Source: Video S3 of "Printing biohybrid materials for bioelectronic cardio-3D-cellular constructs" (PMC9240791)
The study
The authors 3D print hydrogels made from decellularized extracellular matrix, with or without multiwalled carbon nanotubes to make them conductive, load them with cardiomyocytes derived from human pluripotent stem cells (REBL-PAT line), and test what the material and electrical stimulation do to the cells.

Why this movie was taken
It is one of four, covering gel without or with nanotubes (1 mg/mL), each without or with stimulation. This one should be decellularized bovine bone matrix (bECM) without nanotubes, after stimulation for 2 h per day over 5 days (square wave, 2 V to −2 V, 1 Hz). Single greyscale panel, apparently transmitted light, with no fluorescent marker mentioned. Such videos were analysed with the ImageJ macro Myocyter, which follows pixel-intensity changes between frames. Frame interval and scale are not given.

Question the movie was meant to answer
Do the cardiomyocytes in this gel contract after stimulation, and if so, how often and how regularly?

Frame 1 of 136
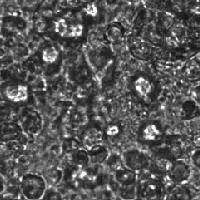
Cardiomyocytes derived from human pluripotent stem cells sit here in a soft gel of decellularized bone matrix, which gives them collagen-rich anchorage but, without nanotubes, little added electrical conduction. In such cells a membrane depolarization lets calcium in through L-type channels, the sarcoplasmic reticulum releases more, and myosin pulls on actin until calcium is pumped away and the cell relaxes. Immature stem-cell-derived myocytes often start this cycle themselves, and gap junctions can spread it to neighbours they touch. The movie asks whether cells beat after five days of daily 1 Hz pulses, and whether any rhythm is regular and shared.

The population is crowded but poorly spread: many cells remain round with distinct rims, as expected of cells held in gel or weakly attached, and few show the elongated shape of mature myocytes. A tapering, Y-shaped structure among the upper cells may be a cell edge or a matrix strand under tension. Several compact, strongly refractile bodies are probably rounded, stressed or dying cells, though cells at another depth could look similar. Sarcomeres cannot be resolved, and one frame cannot separate rest from contraction, so this serves as the reference: a beat should pull cells and the attached matrix briefly out of place, then let them recoil.

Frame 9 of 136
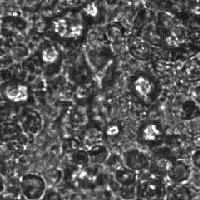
The cardiomyocytes remain mechanically quiet through this whole interval: the round cells, the refractile bodies and the Y-shaped structure all keep their positions, with no shared pull and no recoil. If these cells are able to beat, this is the resting phase, with cytosolic calcium low and cross-bridges detached, so the gel carries no extra load.

Only the upper pair of refractile bodies alters. Around frames 6 to 7 the ring-like outline of the body nearer the Y-shaped structure opens and its partner's outer edge spreads slightly, and this persists to the end. A myocyte lying against the pair could be shifting it, but the cells immediately around it stay still, and a stepwise update of the compressed image would look the same, so I do not count it as a tug. The granular cells on the far side of the structure stay steady after the first frame. The still neighbours give no sign of contraction yet, and without a frame interval the length of this quiet cannot be turned into a rate.

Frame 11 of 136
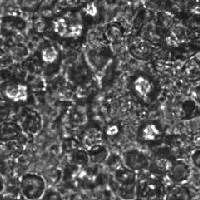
The tissue is now pulled: between frames 10 and 11 the whole visible field jumps the same way, so a contraction is probably under way. The refractile bodies on the near-left side of the Y-shaped structure move away from it and those on its far side move toward it. The large round cells lower down travel just as far. This first step already covers about three quarters of the excursion the field will reach if it is a short twitch, so the onset is abrupt, as expected when calcium release engages many cross-bridges at once.

The stem of the Y-shaped structure behaves differently: it slides toward its open end but hardly moves sideways, so the gel or a cell there is locally deformed. A purely rigid slide would not do that. The refractile bodies keep their shape and are probably passengers. Because nearly everything else moves together, the force may come from contracting tissue outside the field or at another depth, and a jolt to the whole sample is the main alternative. Recoil, then repetition, would favour beating.

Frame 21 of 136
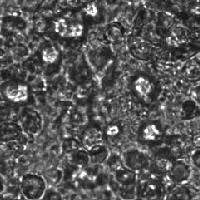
The tissue completes its first pull and then relaxes. The displacement grows a little more until about frame 13, holds to about frame 15, then reverses, with half of the return done by frame 17 and four fifths by frame 19. By frame 21 every region is back at its starting place, including the refractile bodies on both sides of the Y-shaped structure and the large round cells below. At its largest, the shift was about 2% of the diameter of one of those round cells.

A rise within about three frames, a short plateau and a slower fall are what a twitch should give: cross-bridges engage quickly once calcium is released, then detach as calcium is pumped back, while the elastic gel draws its cells home. The return rules out one-way drift. Still, no individual cell is seen to shorten, and the field moves nearly as one, so tissue pulling from elsewhere or a brief movement of the whole sample cannot be separated from contraction here. Repetition would make beating the better explanation.

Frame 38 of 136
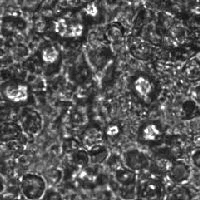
The cardiomyocytes rest through this interval. After the last trace of recoil, the refractile bodies, the Y-shaped structure and the large round cells hold their relaxed positions. This rest is already longer than the pull that preceded it, as in a beating cell that spends most of each cycle refilling its stores and drifting back toward threshold; it does not argue against a rhythm.

Two local changes appear without any shared movement. The ring in the upper refractile pair opens at about frame 29 and has largely re-formed by frame 36. It does so in the middle of rest, so it does not report a pull. From about frame 36, the bright patch of the granular cell group on the far side of the Y-shaped structure breaks up and dims in abrupt steps, and the rounded outline beside it becomes clearer, while the refractile body just below stays put. A myocyte that shortens also thickens and refracts light differently, so this could be early activation of one poorly coupled cell. The stepwise fading equally suits updates of a compressed image.

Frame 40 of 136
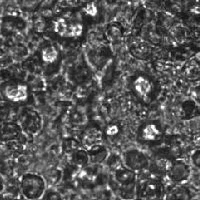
The tissue makes a second pull, in the same direction and by nearly the same amount as the first. Between frames 38 and 40 the refractile bodies on the near-left side of the Y-shaped structure move away from it, those on its far side move toward it, and the large round cells lower down go with them. The stem of the Y again slides toward its open end without moving sideways, so the same local deformation returns with the pull. That repeat is hard to explain by an accidental jolt and fits contracting tissue drawing on a soft, unevenly attached gel.

The half-way point of this rise comes about 28 frames after the first. Renewed calcium release after a resting phase would explain it, although two onsets do not establish regularity. The granular group dims further as the field moves. It had begun to change about two to three frames earlier, which might mark an early-activating cell, but no such change preceded the first pull. No cell is seen to shorten, and the bodies keep their shape, so they again look like passengers. Recoil should come next.

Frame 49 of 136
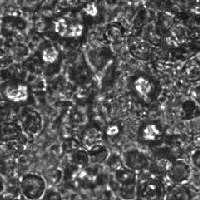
The tissue completes its second pull and relaxes. The displacement peaks near frame 42, holds to about frame 44, is half gone by frame 46 and four fifths gone by frame 49. All regions return together: the refractile bodies on both sides of the Y-shaped structure, the large round cells below, and the structure itself, whose stem slides back along its own axis. The rise, plateau and slower return match the first cycle, as expected if calcium is pumped back into the sarcoplasmic reticulum, cross-bridges release and the gel springs back.

The bright patch of the granular group comes back at about frames 45 to 47, in step with the recoil and not ahead of it. It could belong to a cell that thickens while contracting, but it stayed bright in the first pull, so it is not a dependable sign of the beat. Two closely similar cycles make beating clearly more plausible than drift. The nearly uniform movement still leaves open whether the pulling cells are in this field or beside it. A third cycle would test regularity.

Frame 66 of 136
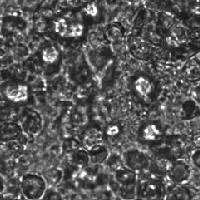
The cardiomyocytes finish relaxing and then rest. The last tenth or so of the displacement drains away by about frame 54, a slow tail that a viscoelastic gel would give after the cross-bridges have detached. From then on, the refractile bodies on both sides of the Y-shaped structure, the structure itself and the large round cells hold their relaxed positions, as expected while calcium stays low between beats.

The granular group on the far side of the structure stays in its bright, compact state to the end, so there is no early sign of a third activation. Only the upper refractile pair changes: its ring opens at about frames 50 to 51 and re-forms by about frame 60. The same ring opened shortly before the first pull and again in mid-rest, so it follows no fixed phase of the cycle and is probably an imaging update, not a cell responding to load. If the first spacing of about 28 frames holds, another pull would be due around the end of this interval or soon after.

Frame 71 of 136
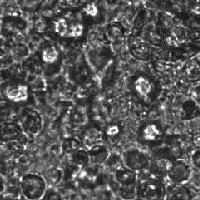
The cardiomyocytes are still at rest. The refractile bodies on both sides of the Y-shaped structure, the structure itself, the granular group on its far side and the large round cells below all keep their positions and appearance.

If the first spacing of about 28 frames were exact, a third pull would have begun by about frame 67, so the rhythm is at least not perfectly even. Spontaneously active stem-cell-derived myocytes commonly vary from beat to beat, because each beat depends on how quickly the membrane drifts back to threshold and the stores refill; a few frames of delay would not be surprising. A missed beat, or an end to the activity, would look the same so far. The stillness is useful in itself: between pulls this sample is very steady, so the earlier displacements stand well clear of any background shaking.

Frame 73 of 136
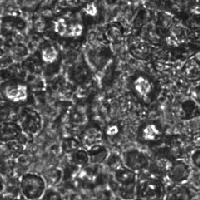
The third pull has begun. From frame 71 to frame 73 the whole field moves in the same direction as in both earlier cycles and reaches about three quarters of their full excursion. The refractile bodies on the near-left side of the Y-shaped structure move away from it, those on its far side move toward it, and the large round cells at the bottom move by a similar amount. The stem of the Y again slides along its own axis with little sideways movement, so the local deformation has come back a third time.

Pulls have now begun near frames 11, 39 and 72, about 28 and 33 frames apart, which fits roughly regular activation with some variation from beat to beat. No change in the granular group came first, so this group does not start the beat. All parts of the field move within the same frame or so, which means either that excitation crosses it faster than the recording can follow, or that one contracting region is towing everything visible. No individual cell can be seen to shorten, and recoil is still needed to complete the beat.

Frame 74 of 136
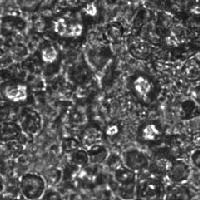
The third pull reaches its peak. In this single step the whole field moves a little further in the same direction: the refractile bodies on both sides of the Y-shaped structure, the granular cells and the round cells at the bottom all advance by similar amounts. The total excursion is now about the same as in the first two pulls, roughly 2% of the diameter of a large round cell.

The rise has therefore taken about three frames, and the near and far sides have risen together. There is no sign of a pull spreading from one side to the other, so neither a lagging gel nor a neighbouring cell joining late needs to be invoked. Repeating the same amplitude three times fits a contractile source that is filled and released to a similar level each time, probably with calcium still raised at this moment. The shared movement still leaves open where that source lies, and no cell visibly shortens.

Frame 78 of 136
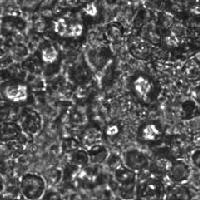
The third pull is held for about two frames and then begins to release. Frames 75 and 76 stay near the peak. By frame 78 the whole field has slipped back by roughly a fifth, with the refractile bodies on both sides of the Y-shaped structure and the large round cells below returning together. The structure's arms lead slightly and have given up about a third.

A brief plateau followed by an early, gentle decline is what a twitch should show as calcium starts to fall: cross-bridges detach faster than they re-form, but enough remain to hold most of the load. The two earlier pulls also held only briefly before letting go, so the cycle is keeping its shape. The granular far-side cells are only slightly altered, and nothing identifies the source of force. The release is small so far, and most of the return should still follow.

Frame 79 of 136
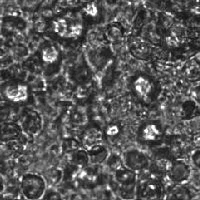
The tissue relaxes sharply. In this one step the whole field returns by about half of the full excursion, leaving roughly a third: the refractile bodies on both sides of the Y-shaped structure and the large round cells near the bottom all go back together, and the stem of the Y slides back along its axis. This is the largest single step of the release, although a skipped moment in the recording may make it look more abrupt than it was. It fits the steep part of a twitch's relaxation, when calcium has fallen far enough for most cross-bridges to let go and the elastic gel pulls its cells home.

The upper pair of refractile bodies changes in its own way: the ring of the body nearer the structure opens and its partner's outer edge spreads the other way. The same thing happened shortly before the first pull and twice during rest, so it is not a response to unloading and does not show that these rounded cells contract; an update of the compressed image is the likelier cause.

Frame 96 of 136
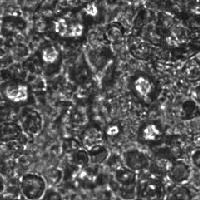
The tissue completes the third recoil and returns to rest. The remaining third of the displacement is mostly gone by frame 81 and all but gone by about frame 84, after which the refractile bodies, the Y-shaped structure and the large round cells hold still. The broken ring in the upper pair re-forms by about frame 87, so its change was transient and does not indicate damage.

If myocytes drive these episodes, calcium is back in the stores and the cross-bridges have detached, leaving the gel slack. The tail is short beside the long rest that follows, as in cells that relax fully before the next beat and do not hold residual tension. Three pull-and-release cycles of similar size, shape and direction now favour beating, although no shortening cell is visible and the movement is shared by almost the whole field. At the earlier spacing of 28 to 33 frames, the next pull would fall near frames 100 to 105.

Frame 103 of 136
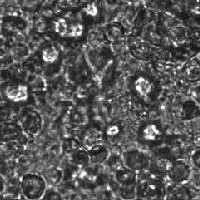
The cardiomyocytes stay at rest, and nothing has yet pulled on the gel: the refractile bodies on both sides of the Y-shaped structure, the structure itself and the large round cells hold their places to the last frame. Calcium is probably still low and the cells are drifting back toward threshold.

The granular group on the far side of the structure does change. From about frame 100 its bright patch breaks up and dims and the rounded outline beside it emerges, as happened before the second pull. A cell that thickens as its myofilaments take up load could look like this, and the timing is right for an early-activating cell. But the fading comes in abrupt steps with a frozen image between them, which suits updates of a compressed image at least as well, and neither the first nor the third pull was preceded by it. It is therefore a local curiosity, not a dependable onset. The next shared displacement would be expected within a few frames.

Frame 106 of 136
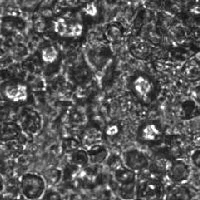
The tissue makes a fourth pull, inside the expected window. The displacement climbs in three even steps across frames 104, 105 and 106 and reaches nearly the same size as before. The refractile bodies on the near-left side of the Y-shaped structure move away from it, those on its far side toward it, and the large round cells at the bottom move equally far. The stem of the Y once more slides toward its open end but barely moves sideways, so the same patch of gel or cell is deformed each time.

Pulls have now begun near frames 11, 39, 72 and 104, about 28, 33 and 32 frames apart, which favours fairly regular activation, probably spontaneous calcium release after each rest. Without the frame interval this cannot be compared with the 1 Hz training pulses. A graded, shared and repeatable displacement is not what compression updates produce; the remaining rival is movement of the whole sample, perhaps towed by beating tissue outside the field. Recoil is still needed to complete the beat.

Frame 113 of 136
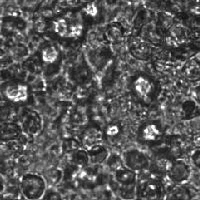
The tissue peaks and then relaxes from the fourth pull. The displacement holds near its maximum until about frame 109, is half gone by frames 111 to 112, and about a quarter remains at frame 113. All regions return together, including the refractile bodies on both sides of the Y-shaped structure and the large round cells at the bottom. The plateau is slightly longer than in the earlier cycles, but the order is the same: a quick rise, a short hold and a slower fall, as expected when calcium is cleared, cross-bridges detach and the gel unloads.

The bright patch of the granular group returns at about frames 110 to 112, in step with this recoil, as it did in the second cycle; it had stayed bright in the first and third. So it alters only in alternate pulls, which is no basis for naming it as the source. The ring in the upper refractile pair opens again at about frame 110. It has also opened during rest, so it does not report unloading.

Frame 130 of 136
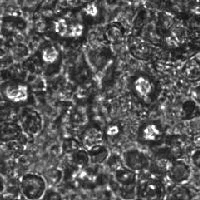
The tissue finishes relaxing from the fourth pull by about frame 116 and then rests. The refractile bodies on both sides of the Y-shaped structure, the structure itself and the large round cells below settle together at their former places, and afterwards nothing moves beyond a trace. If myocytes drive this, calcium is back in its stores and the gel is unloaded.

The ring in the upper pair re-forms by about frame 117, following its own schedule and not leading the recoil. The granular group's patch alters slightly near frame 123 but keeps its bright form. Four cycles of closely similar size and shape now support beating at a roughly steady spacing. That each ends at the same rest position also means the gel is not being permanently deformed by these small loads. No shortening cell has been seen, and because nearly everything moves together, contraction outside the field or movement of the whole sample remains possible. At the earlier spacing of 28 to 33 frames, the next pull would be due around frames 133 to 138, partly beyond the movie's end.

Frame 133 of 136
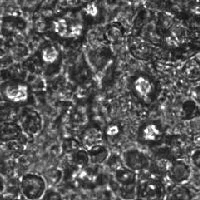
The tissue is just starting a fifth pull. Frames 130 to 132 are still at rest, but at frame 133 the whole field has begun to move in the usual direction: the single refractile body, the pair at the left edge, the far-side bodies and the large round cells below all shift by about a sixth of a full excursion. The step is small, but it is shared by every region and exceeds the flicker seen during rest, so calcium release and the first cross-bridge loading have probably begun. The timing is about 29 frames after the fourth pull, at the early end of the expected window.

The upper refractile pair changes first: its ring opens at frame 131 and its partner's outer edge spreads slightly away from the Y-shaped structure. Since the same ring has opened before a pull, during rest and during relaxation, it marks no phase of the beat and does not point to a myocyte beside it. The granular group is unchanged. Further movement in the next frames would confirm the pull.

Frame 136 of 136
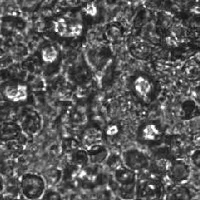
The tissue makes its fifth pull as the movie ends. The main step comes between frames 133 and 134, and by frame 136 the displacement has reached the size of the earlier four. The refractile bodies on the near-left side of the Y-shaped structure move away from it, those on its far side move toward it, and the large round cells at the bottom move equally far. The stem of the Y again slides along its axis with little sideways movement, so the same local deformation accompanies this pull.

Pulls now begin near frames 11, 39, 72, 104 and 134, about 28, 33, 32 and 29 frames apart, consistent with fairly regular spontaneous calcium release. Their amplitude hardly varies. The granular group's patch stays bright here, which removes it as the candidate source.

Recoil falls beyond the movie, and no individual cell visibly shortens. The shared displacement with one repeatable local deformation is best explained by beating tissue that draws this field along, but this movie alone cannot give a rate, place the contracting cells or show that stimulation caused the activity.

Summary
Cardiomyocytes contract when depolarization admits calcium, the sarcoplasmic reticulum releases more, and myosin pulls on actin. Calcium removal ends the pull, and the elastic gel recoils. Neither voltage nor calcium is visible here, so movement is the only evidence.

The crowded, mostly rounded cells are pulled the same way five times, with rises centred near frames 11, 39, 72, 104 and 134. Each rise takes about three frames; the first four hold for two to four frames, are half reversed about seven frames after the rise and return to the same rest position; the fifth recoil falls beyond the end. The shift is small, about 2% of the diameter of a large round cell, and its size hardly varies. It involves the whole field at once: the lower round cells move as far as the refractile bodies, and no spread from one side to the other can be resolved. The exception is the Y-shaped structure, whose stem slides along its axis but hardly sideways in all four complete pulls. The granular group's patch dims only in the second and fourth pulls, and the upper pair's ring opens at no fixed phase, so neither marks the beat; both change in steps that suit image compression.

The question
The movie answers this largely. It shows a repeating twitch-like displacement with recoil, compatible with contraction: compare frames 14, 42, 75 and 108 with 1, 70 and 103. Intervals are about 28, 33, 32 and 29 frames, a fairly regular rhythm over only four intervals, and a few duplicated frames make each uncertain by about one frame. Image compression does not explain a graded, shared displacement with the same local deformation each time. However, no individual cell visibly shortens, and tissue beating outside the field, or movement of the whole sample, could carry these cells. Without a frame interval there is no rate. The two films that file order makes the unstimulated gels show irregular jitter of the whole field without a repeating pull. The other stimulated gel, with nanotubes, shows larger pulls of the same kind about every 16 frames. This agrees with more regular beating after stimulation, but it is one film per condition, and file identity is inferred.

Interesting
1. The displacement is almost uniform, with local deformation around the Y-shaped structure. Perhaps contracting tissue beside or below the field tows it, while the stem is held sideways by an attachment or a cell at another depth. Confidence is moderate for the pattern, low for the cause. A wider field, calcium imaging, beads in the gel and a cell-free gel control could locate the force and exclude sample movement.

2. The spacing of about 31 frames would equal the 1 Hz training period if recording was near 30 frames per second. Even then, it would not show that training set the rate: in human stem-cell-derived embryoid bodies, cells stimulated at 1 Hz beat at about 1 Hz, but so did unstimulated controls, whereas 2 Hz training raised the spontaneous rate [PMC4735644]. Recovering the frame rate, recording with stimulation off, and training other gels at 2 Hz would separate these.

3. Many cells stay rounded, with compact refractile bodies among them, and they move as passengers. Weak adhesion, immaturity or death could limit force transmission, though focus matters too. Confidence is moderate for rounding, low for its cause. Staining for troponin T, α-actinin, connexin 43 and viability, aligned with motion maps, would test this.

